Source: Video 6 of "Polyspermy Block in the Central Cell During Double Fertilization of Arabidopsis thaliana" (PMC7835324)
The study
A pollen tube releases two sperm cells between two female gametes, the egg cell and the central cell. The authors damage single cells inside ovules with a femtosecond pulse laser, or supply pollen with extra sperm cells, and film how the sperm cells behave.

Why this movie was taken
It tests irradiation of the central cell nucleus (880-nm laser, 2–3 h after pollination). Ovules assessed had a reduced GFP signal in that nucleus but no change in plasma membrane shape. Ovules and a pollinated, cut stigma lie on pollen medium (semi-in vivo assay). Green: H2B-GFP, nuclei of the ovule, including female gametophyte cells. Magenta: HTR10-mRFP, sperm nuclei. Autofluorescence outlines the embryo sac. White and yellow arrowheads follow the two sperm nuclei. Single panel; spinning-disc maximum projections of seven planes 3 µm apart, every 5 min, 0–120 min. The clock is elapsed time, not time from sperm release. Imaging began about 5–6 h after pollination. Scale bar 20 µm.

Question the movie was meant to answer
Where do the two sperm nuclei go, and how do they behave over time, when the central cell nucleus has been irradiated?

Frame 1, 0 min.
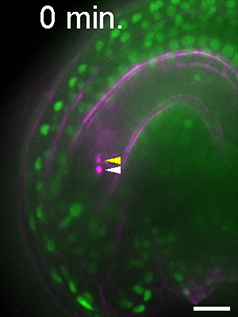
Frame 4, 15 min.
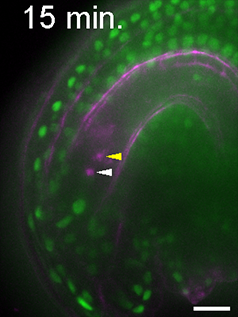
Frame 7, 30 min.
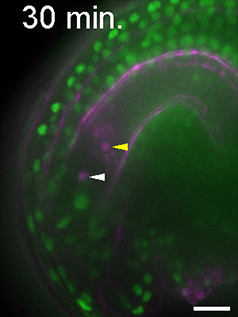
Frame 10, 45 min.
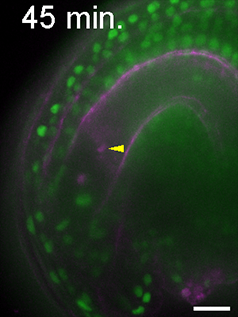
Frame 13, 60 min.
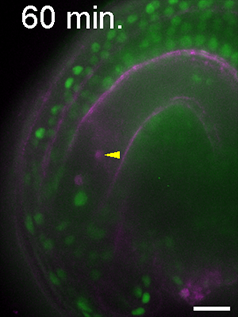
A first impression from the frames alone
Chalazal sperm nucleus advances, then reverses before reaching a nucleus. Seen: the nucleus moves toward the haze until about 30 min, slides sideways by 45 min, slips back toward the egg side by 55 min and then roams locally. The reversal is larger than the movement of nearby tissue. Established: in other work female F-actin carries sperm nuclei inward. Inference: transport may start without an intact central cell nucleus but need it to be maintained. An elastic recoil, a flow of damaged cytoplasm, or an unfused sperm cell moving along the gamete boundary could give the same path.

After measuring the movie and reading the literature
Sperm nucleus advances, then retreats and wanders
In one plant ovule whose central cell nucleus had been hit by a laser, one sperm nucleus moved inward for about half an hour, slid most of the way back and then hovered without visibly fusing, a failure the authors already describe as 'roaming'.

What could not be tested comes first: whether the sperm cell fused, where the damaged nucleus lay, what actin did, and whether the same return occurs in another irradiated ovule. The finding rests on 1 nucleus in 1 movie.

After double fertilization each sperm nucleus normally travels to its partner nucleus and merges with it. Here the central cell nucleus had been laser-damaged. The sperm nucleus heading that way moved 8.5 µm inward by 30 min, was back to 2.6 µm by 55 min, then hovered at 2–4 µm. A second tracker agreed. Depending on drift correction, the return by 55 min is 4.6–6 µm, three to four times the tissue movement. It shrinks to 1.9 µm if the axis is turned 40 degrees one way and grows to 7.1 µm the other way. Neighbouring red fragments are unlikely to have been swapped for it, but a brightness dip suggests some depth movement. The phrase 'before reaching a nucleus' cannot be checked, because no central cell nucleus is visible.

The egg-side nucleus widened and gained faint green signal, as expected from fusion with a dim egg nucleus. The central-cell-side nucleus stayed compact.

In movies with undamaged central cells, 5 of 6 tracked nuclei pulled back at most 1.6 µm. The sixth, in V5, pulled back 4.1 µm, mainly where two nuclei merge. Most of these controls fuse, and a fused nucleus cannot wander, so they do not isolate an effect on transport. Of three nuclei the authors call unfused, two strayed at most 1.7 µm in 90 min, but one shifted 5.6 µm, mostly sideways. A sperm cell that never fused is therefore less likely, not excluded.

The paper already reports that sperm nuclei 'roamed around the nuclear region' in 11 of 18 irradiated ovules, citing this movie, and infers inhibited nuclear fusion. It does not describe an advance and return in the text read, including the Discussion. Supplementary Fig. S3, another such ovule, could not be opened. Kawashima and colleagues showed that inward actin flow carries the nucleus and that blocking its regulator leaves condensed, unfused sperm chromatin.

The best account is transport after fusion followed by failed docking (about 55%). That a healthy nucleus sustains transport is compatible but untested. What is added is one measured path of a reported behaviour, so interest is low to modest.

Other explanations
1) Unfused sperm cell moving along the gamete boundary, about 17%. Newly tested on 3 nuclei judged unfused by the authors: two in V7 (90 min) strayed at most 1.7 µm, against 8.8 µm here; the third, V4 white, moved 5.6 µm in 30 min, not corrected for drift, though only 2.3 µm along the axis and away from the central cell. So 2 of 3 speak against this rival and 1 shows that an unfused nucleus can shift. Also for it: final displacement is only 3.6 µm and the nucleus stays compact.
2) Flow, settling or recoil of damaged cytoplasm, about 13%. Untested: haze cross-correlation failed (error 0.5–0.9). Fragments spread rather than clearly moving with the nucleus.
3) Depth or projection effect, about 9%. For: the brightness dip at 55 min. Not resolvable in a maximum projection.
4) Swap with a fragment, or drift, about 6%. Against: checks.
The reader's idea that transport starts without an intact nucleus but needs one to be maintained is a possible mechanism within the best account, not tested here.

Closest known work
Nearest: PMC7835324 (source, opened): the same movie, called roaming, 11/18. What is left as new is only the measured direction, size and timing of the path in one ovule.
PMC4221737 (Kawashima 2014, passages opened): an F-actin aster travels with the sperm nucleus and inward actin flow needs ROP8 and myosin; with DN-ROP8 the central-cell sperm chromatin stays condensed and unfused while the egg-side one decondenses. Same end state; differs in perturbing actin regulation, not the nucleus, and I found no reversal in the passages read.
PMC5320560 (tobacco and maize, passages opened): wiskostatin stops a sperm nucleus in transit; no return.
PMC7586128 (GEX1, passages opened): sperm nuclear fusion defective in egg and central cell; a fusion defect.
PMC8652256, PMC10609895, PMC6491811: search abstracts only.

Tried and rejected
Stage or tissue drift as sole cause: too small. Left-wall tracking jumped between structures; left-tissue drift is unreliable after 65 min. Haze centroid was contaminated; haze cross-correlation failed. GFP search for the central cell nucleus: arrowhead overlay was the top hit in Video 6 and the V4 hit was not checked; V5 showed its nucleus clearly in the averaged image, so absence in Video 6 is judged by eye. Fragment swap: unlikely, not excluded. Searches on actin-driven, nucleus-free or backward sperm nuclear movement gave no report of retreat after plasmogamy, within open PMC titles and abstracts only.

